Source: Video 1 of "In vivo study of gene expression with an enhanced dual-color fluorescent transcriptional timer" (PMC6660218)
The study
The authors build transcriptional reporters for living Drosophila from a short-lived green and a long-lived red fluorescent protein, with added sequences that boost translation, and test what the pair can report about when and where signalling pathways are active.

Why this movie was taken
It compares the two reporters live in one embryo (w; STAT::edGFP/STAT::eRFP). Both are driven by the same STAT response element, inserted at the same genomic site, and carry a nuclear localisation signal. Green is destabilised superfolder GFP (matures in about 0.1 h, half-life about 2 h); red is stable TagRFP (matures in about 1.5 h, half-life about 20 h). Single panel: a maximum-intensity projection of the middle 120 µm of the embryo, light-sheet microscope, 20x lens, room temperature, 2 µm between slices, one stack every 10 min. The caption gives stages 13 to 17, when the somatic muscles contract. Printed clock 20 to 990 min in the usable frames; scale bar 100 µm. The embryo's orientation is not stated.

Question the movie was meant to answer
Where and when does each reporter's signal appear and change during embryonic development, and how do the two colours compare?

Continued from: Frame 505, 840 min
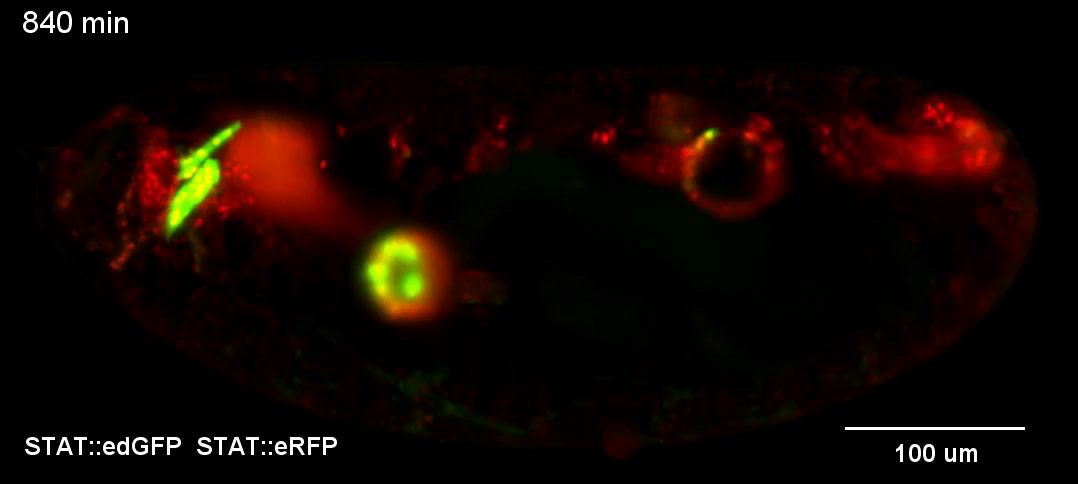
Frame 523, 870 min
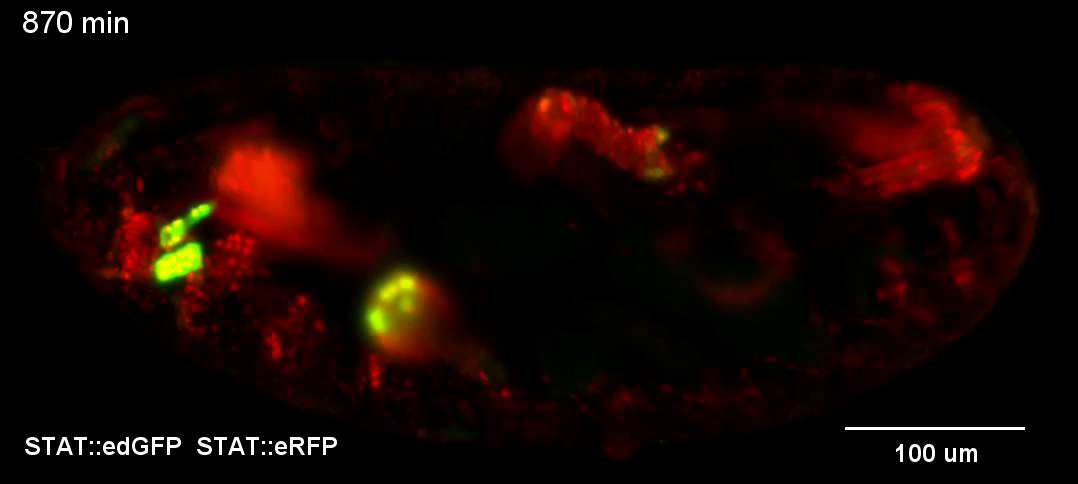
The embryo's movement looks episodic: the body barely shifts from 840 to 850 min, then the head rearranges by 860 and the whole animal rolls ventrally by 870. Embryos of this age are known to move in rhythmic bursts (PMC11175612), though 10-min sampling would miss fast twitches. At 860 min the head muscles shift about 18 µm posteriorly and swing upright against an almost unmoved pharyngeal block, so this step is mostly a local head retraction, smaller than the one at 820 min. By 870 min they lie about 45 µm ventrally, and the lower fibre is a blunt block about half its former length. Contraction or tilt could each explain that, as before.

The roll again brings eRFP-rich ventral cells into view and turns the presumed proventriculus to show an edGFP-rich front cap with an eRFP-rich rear. The presumed hindgut tube returns with edGFP at both edges of its posterior end, while a separate gut arc behind it shows only eRFP. That arc is the ring seen blurred and lower, so its own edGFP patch is probably hidden at this angle rather than being the hindgut band. The two presumed spiracle arms separate again.

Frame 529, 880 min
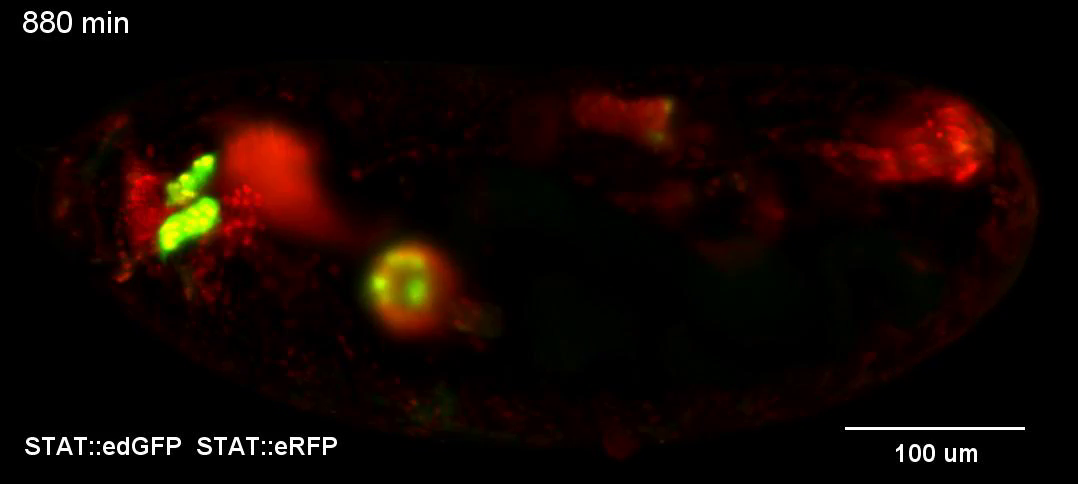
The embryo rolls partly back dorsally, another swing in its probable bout of muscle contractions. The head muscles rise about 20–25 µm, the presumed proventriculus about 13 µm and the pharyngeal block about 10 µm, and most ventral eRFP-rich cells leave view. Organs near the body axis should shift less in a roll, as the block and proventriculus do, although the head muscles may also be moving locally.

The lower fibre lengthens from roughly 30 to 45 µm without thinning, and its partner broadens at nearly unchanged length. A fibre of constant volume should thin as it lengthens, so tilt probably contributes alongside any relaxation. Both stay edGFP-rich, with eRFP-containing nuclei standing out along them.

The presumed proventriculus again shows an edGFP-rich core inside its ring, close to the 840 min view but dimmer, and the block's eRFP-rich tail curves down toward it. The presumed hindgut's anterior bend fades, probably by moving deeper, but its posterior edGFP band persists, favouring localised signalling over an effect of angle.

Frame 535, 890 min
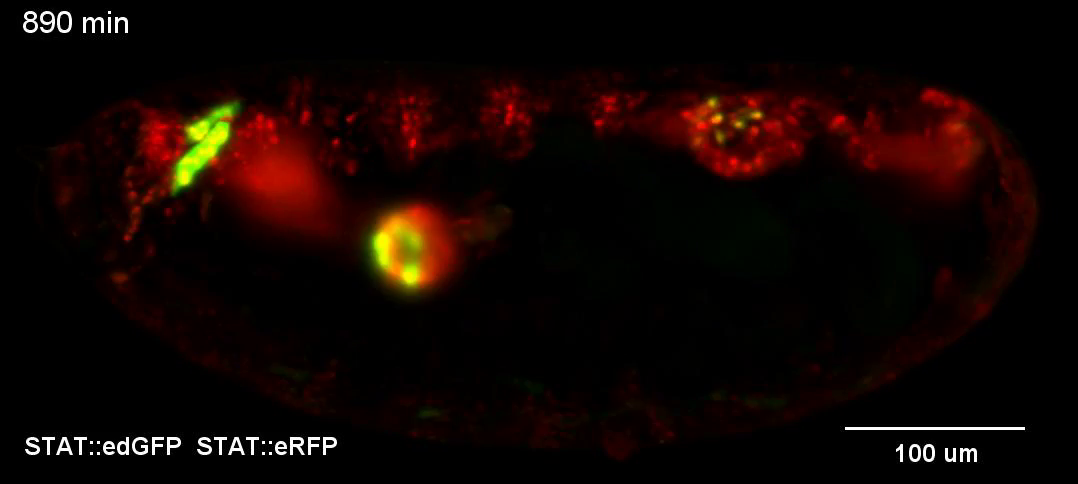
The embryo rolls strongly dorsally, back to nearly the 800 min view, as its probable bout of muscle contractions continues. The head muscles rise about 35 µm together with the eRFP-rich nuclei behind them, and the presumed proventriculus about 20 µm. The pharyngeal block hardly moves but blurs, so its dimming again reflects depth rather than reporter loss.

The lower muscle fibre now thins as it lengthens slightly, to about 50 µm, and lies parallel to its partner. Thinning is what relaxation at constant volume predicts, so relaxation is better supported here than at 880 min, though tilt remains possible. Both fibres stay edGFP-rich.

Segmental eRFP-rich clusters, about 55 µm apart, return to the dorsal flank. The rounded gut cluster also returns, with edGFP-bright nuclei grouped dorsally above an eRFP-rich rim, while the presumed hindgut tube and its edGFP band leave view. The cluster is most likely the ring's own wall seen face-on, with its edGFP nuclei spread over part of the surface. It need not be the hindgut band, which was seen apart from the ring at 810 min.

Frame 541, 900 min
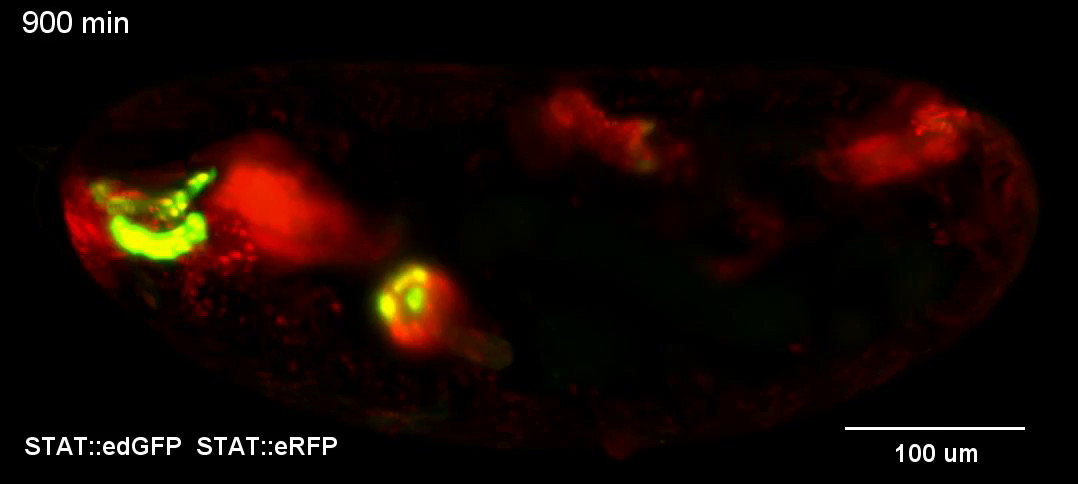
The embryo rolls back ventrally, another large swing, while its head probably makes a separate movement of its own. The head muscles drop about 45 µm, the presumed proventriculus about 30 µm and the pharyngeal block about 20 µm, and the dorsal segmental eRFP-rich nuclei leave view. The muscles also shift about 25 µm anteriorly while the block stays put along the body axis, so this looks like local head extension, opposite to the retraction at 860 min.

The lower fibre, straight at 890 min, bows into a thick crescent. A fibre pulling between its ends should straighten, so it may be slack, with neighbouring muscles drawing its attachments together, though tilt or wrapping around head tissue could also curve it. Both fibres remain edGFP-rich.

The block brightens sharply as it comes into better focus, confirming that its dimming at 890 min was not reporter loss. The presumed hindgut returns with edGFP edging its posterior end, and the blurred gut arc well below and behind it shows only eRFP. The band therefore persists through the rolls, while the ring's own edGFP is visible only at some angles.

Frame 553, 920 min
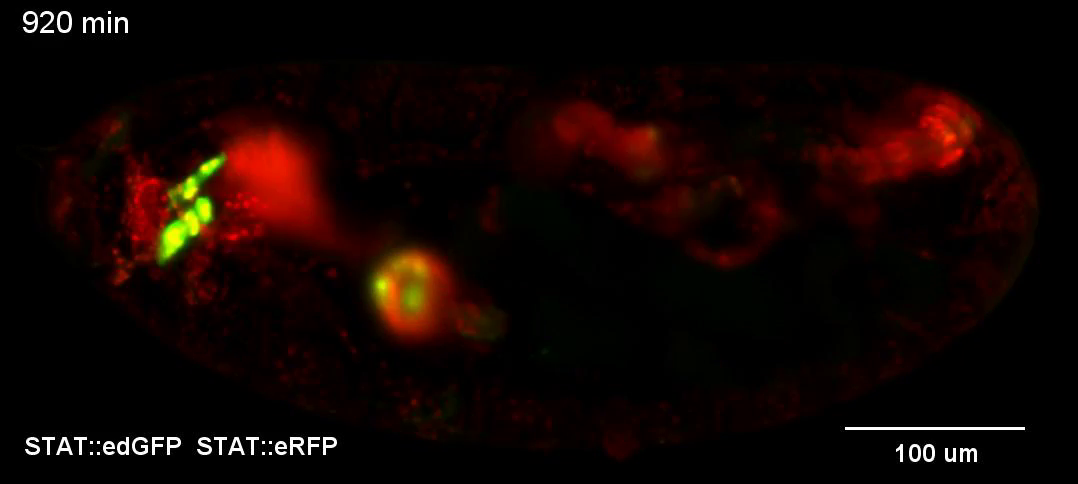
The head retracts again, and this first step is local because the trunk holds nearly still. By 910 min the head muscles and the eRFP-rich nuclei in front of them have shifted about 12–15 µm posteriorly, reversing the extension at 900 min, while the presumed proventriculus moves only a few micrometres. The curved lower fibre becomes a straight, thick block about 35 µm long, as expected if slack is taken up by contraction, though tilt could add to the shortening. By 920 min it is about 40 µm long and thinner, consistent with relaxation. Nucleus-sized swellings now stand out along it, supporting a multinucleate fibre, and both fibres remain edGFP-rich.

Between 910 and 920 min the whole body then rolls partly dorsally: the head muscles rise about 15 µm, the presumed proventriculus about 9 µm and the pharyngeal block about 6 µm. The arc behind the presumed hindgut turns into a fuller eRFP-rich ring with faint edGFP dorsally, while the hindgut's own posterior edGFP band, though weaker, is still visible, again as two sites. Ten minutes is too short to read the band's dimming as shutdown.

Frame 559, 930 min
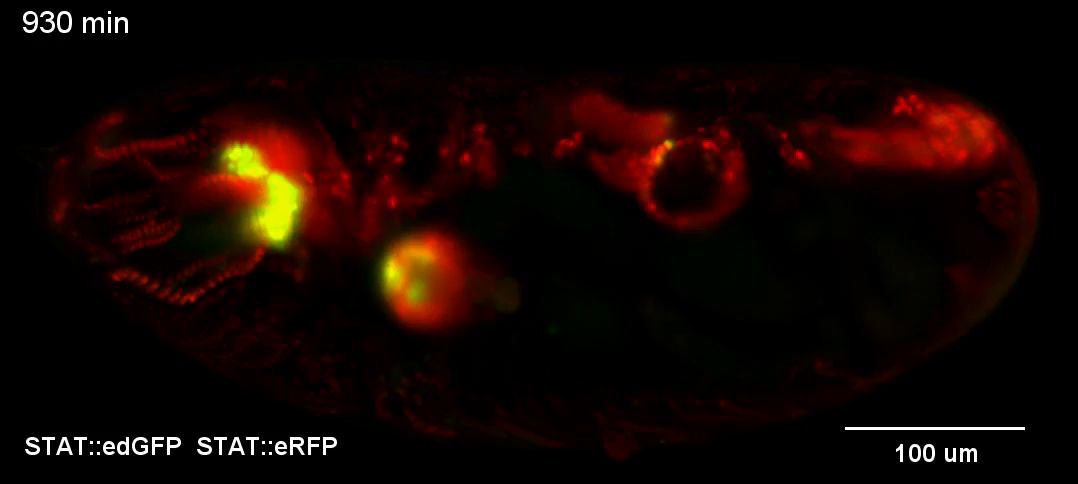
The head makes another strong retraction, comparable with the one at 820 min, probably with a partial dorsal roll of the body. The edGFP-rich muscles shift about 40 µm posteriorly over the pharyngeal block and bunch together. The lower fibre shortens from about 45 to 30 µm and thickens, as contraction predicts, though an end-on tilt would look similar and could also make both fibres appear brighter. Ten minutes is too short to credit new transcription for all of that.

In front of them, strings of eRFP-rich beads about 4 µm apart now run back from the head tip. They may be nuclei in pleats of head epidermis drawn inward and seen edge-on, or long muscle fibres with rows of nuclei. Either way, their eRFP was made earlier.

Segmental eRFP-rich clusters return dorsally. The gut ring shifts about 30 µm anteriorly and dorsally, opening around a dark lumen. Its edGFP patch now lies close beside the edGFP edge of the presumed hindgut. The roll could simply overlay the two sites, which were well apart in earlier views, so this closeness alone does not show one shared boundary.

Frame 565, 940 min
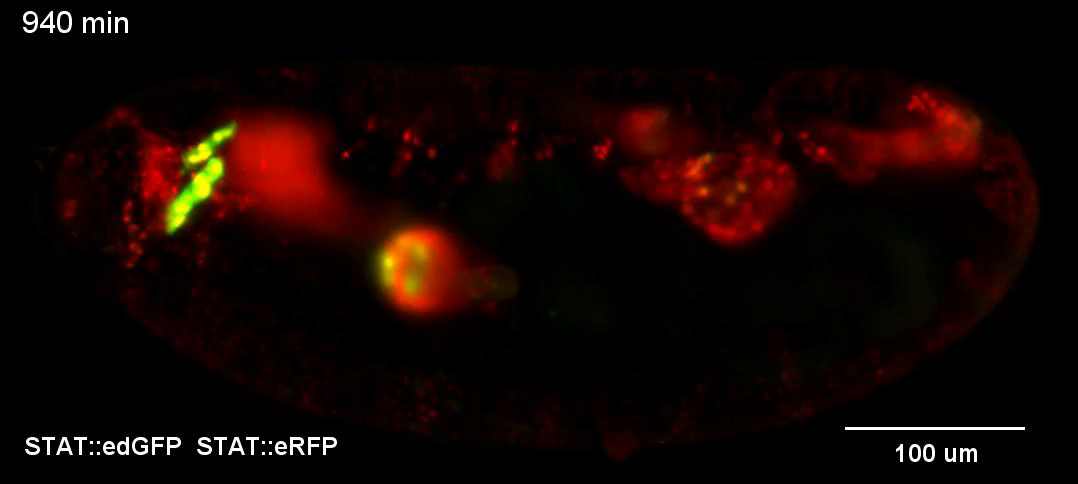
The head extends again, releasing the retraction seen at 930 min, while the trunk barely shifts: the presumed proventriculus moves only about 5 µm, so this is mostly local. The bunched muscles separate into two parallel edGFP-rich spindles, the lower one about 45 µm further anterior. It lengthens to nearly 50 µm and thins by about half, as relaxation predicts. That is more thinning than constant volume allows, so tilt or blur probably exaggerated its thickness at 930 min. Bright nucleus-sized swellings again line both fibres.

The beaded strings vanish, leaving scattered eRFP spots and a patch in front of the muscles. Pleats of head epidermis unfolding would do this, making that reading likelier than long muscle fibres.

The uncovered pharyngeal block is now almost purely eRFP, with its tail nearly reaching the proventriculus, consistent with transcription that ran down earlier.

The gut ring's dark lumen is replaced by a similarly sized field of eRFP-containing nuclei, probably the wall seen face-on rather than a collapsed tube. Several contain edGFP away from the hindgut junction, so the signalling zone looks broader than one narrow boundary.

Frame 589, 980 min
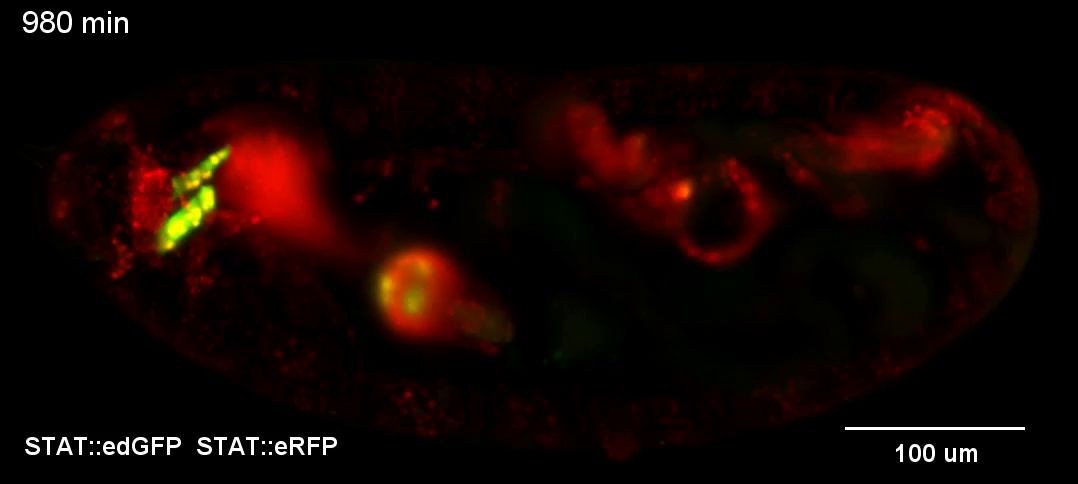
The embryo keeps moving, but more gently, with a brief head extension during a slight ventral roll. The head muscles drift anteriorly by 960 min and are furthest forward at 970, when the lower fibre bunches and curves; by 980 it is again a straight spindle, about 40–45 µm long. Fine parallel eRFP-rich streaks appear between the muscles and the pharyngeal block only at 970, probably head tissue stretched by the extension or other muscle fibres, so pleated epidermis need not explain every such string. Both fibres remain edGFP-rich, as expected if they still replace this short-lived protein.

The presumed proventriculus sinks about 12 µm. Its edGFP still marks the front wall and core but dims by roughly a quarter to a third over these 40 min while its eRFP mostly holds. That is about what decay with little new synthesis would give, so transcription there may be running down. Its faint sleeve swings further ventrally, as a flexible midgut connection might.

The gut ring's lumen returns at 950, fades with the wall at 960–970, probably through depth, and is sharp again at 980, confirming that the tube had not collapsed. Its visible edGFP is again on the hindgut side, but a ring view hides the edGFP nuclei seen in the face-on wall at 940, so it says little about how broad the zone is.

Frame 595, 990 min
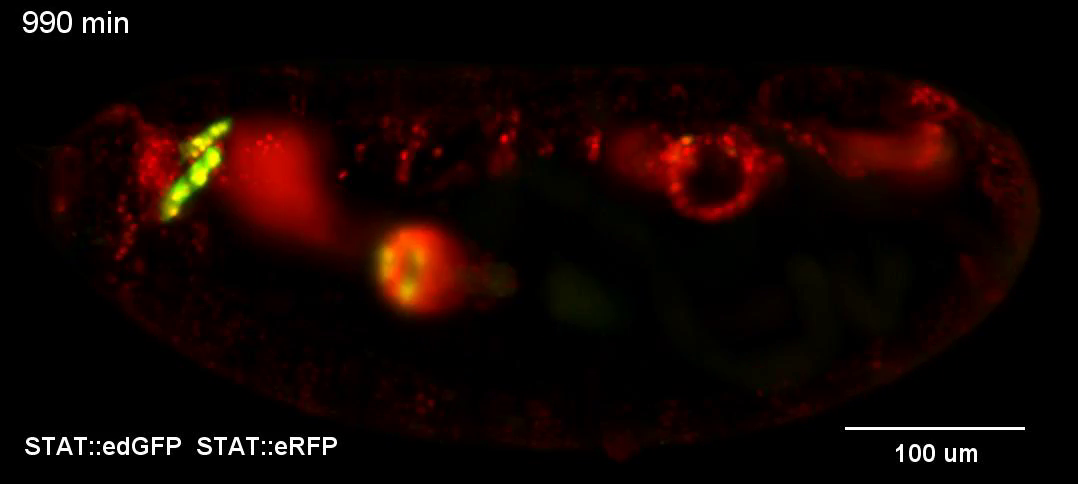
The embryo rolls dorsally again, in another swing of its probable bout of muscle contractions. The head muscles and gut ring rise about 20 µm and the presumed proventriculus about 13 µm. Segmental eRFP-rich clusters, roughly 50–55 µm apart, reappear along the flank, and a few similar nuclei now overlie the pharyngeal block, suggesting the series continues toward the head. All this eRFP was made earlier.

The lower muscle fibre lengthens slightly to about 50 µm and thins, consistent with relaxation or reduced tilt. Its edGFP-rich nuclei still suggest continuing synthesis, unlike the eRFP-only block, although less of the fibre is at the display ceiling than earlier, so output may be easing. The presumed proventriculus is now mostly eRFP, with edGFP left in a few spots of its front wall and core and well below its level around 850 min.

The gut ring keeps an open lumen, but its edGFP spot weakens and the adjoining presumed hindgut becomes a blurred stub. Turning or depth explains this better than shutdown within 10 min. Faint coiled outlines show ventrally, perhaps midgut loops; yolk autofluorescence could account for them.

At the end, edGFP thus marks head muscle, a fading proventriculus and a small gut site, while eRFP also retains tissues whose signalling has probably declined.

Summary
JAK/STAT signalling sends Stat92E into nuclei, where it drives both reporters from the same element. edGFP follows recent transcription, while eRFP lags and then records past activity. Both were scarce at 20 min. A presumed posterior spiracle domain brightened sharply in edGFP by 80 min, eRFP spots multiplied from 80–110 min, and the domain was nearly eRFP-only by about 510 min. From about 120 min new edGFP arose behind the head, and part of this region later resolved into probable head muscles. A presumed pharyngeal block brightened steadily until about 470 min, then lost edGFP from about 590 min as its eRFP rose. Tubes resembling proventriculus and a gut loop were edGFP-rich at 510 min and gained eRFP later. Slight rocking from about 700 min became large body rolls from 800 min, with repeated head retractions from 820 min, probably through muscle contraction. By 990 min edGFP persisted mainly in head muscle, with the proventriculus fading and little left in the gut. Organ names are inferred from position and shape.

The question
The movie answers this partly. It shows edGFP appearing first in new domains and eRFP outlasting it in the spiracle (510 min) and the anterior block (640–830 min). In the posterior domain eRFP spots came about an hour after edGFP was first seen but only 10–20 min after its sharp rise, so the lag cannot be read as a clean maturation time. Head muscles carry both at 990 min, as expected of continuing synthesis. The colours therefore separate recent, sustained and probably finished expression. The movie does not fix exact on and off times: projection depth and rolling change apparent intensity, bright edGFP reaches the display ceiling, channel brightness is uncalibrated, and steady transcription also shifts the balance toward eRFP. eRFP-only tissue may have signalled weakly rather than stopped. The surface movie helps for the segmental clusters, which go from edGFP-rich to eRFP-dominated. Organs and Stat92E dependence were not independently tested.

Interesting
First, late gut edGFP lies in at least two places: a band at the posterior end of the presumed hindgut tube and a patch on the nearby ring, seen apart in the same frames (640–830 min) and both weak by 990. These could be signalling boundaries between gut regions. JAK/STAT also acts in embryonic midgut visceral muscle (PMC10112927), and the ring might be another organ. Confidence is fairly high for two sites, low for identity. Gut-region and muscle markers, Unpaired expression and Stat92E knockdown would test it.

Second, the presumed proventriculus keeps edGFP longest in its front wall and core while eRFP dominates its rear, and its edGFP falls by more than half between 850 and 990 min. Signalling may last longest where epithelium folds inward and then end, or cells may leave a signalling zone carrying eRFP. Confidence in the pattern is fairly high, in the mechanism low. Photoconverting and tracking its cells, then blocking Domeless, could distinguish these.

Third, two head muscles stay edGFP-rich while segmental cells show mainly eRFP. Spindle-shaped fibres in the surface movie carry edGFP too, and adult muscle shows basal JAK/STAT activity (PMC6996930). Muscle may need prolonged STAT activity, or its many nuclei may simply yield more reporter. Confidence in persistence is high, in function low. Mutated STAT sites, nascent-transcript imaging and muscle-specific knockdown with contraction measurements would test this.

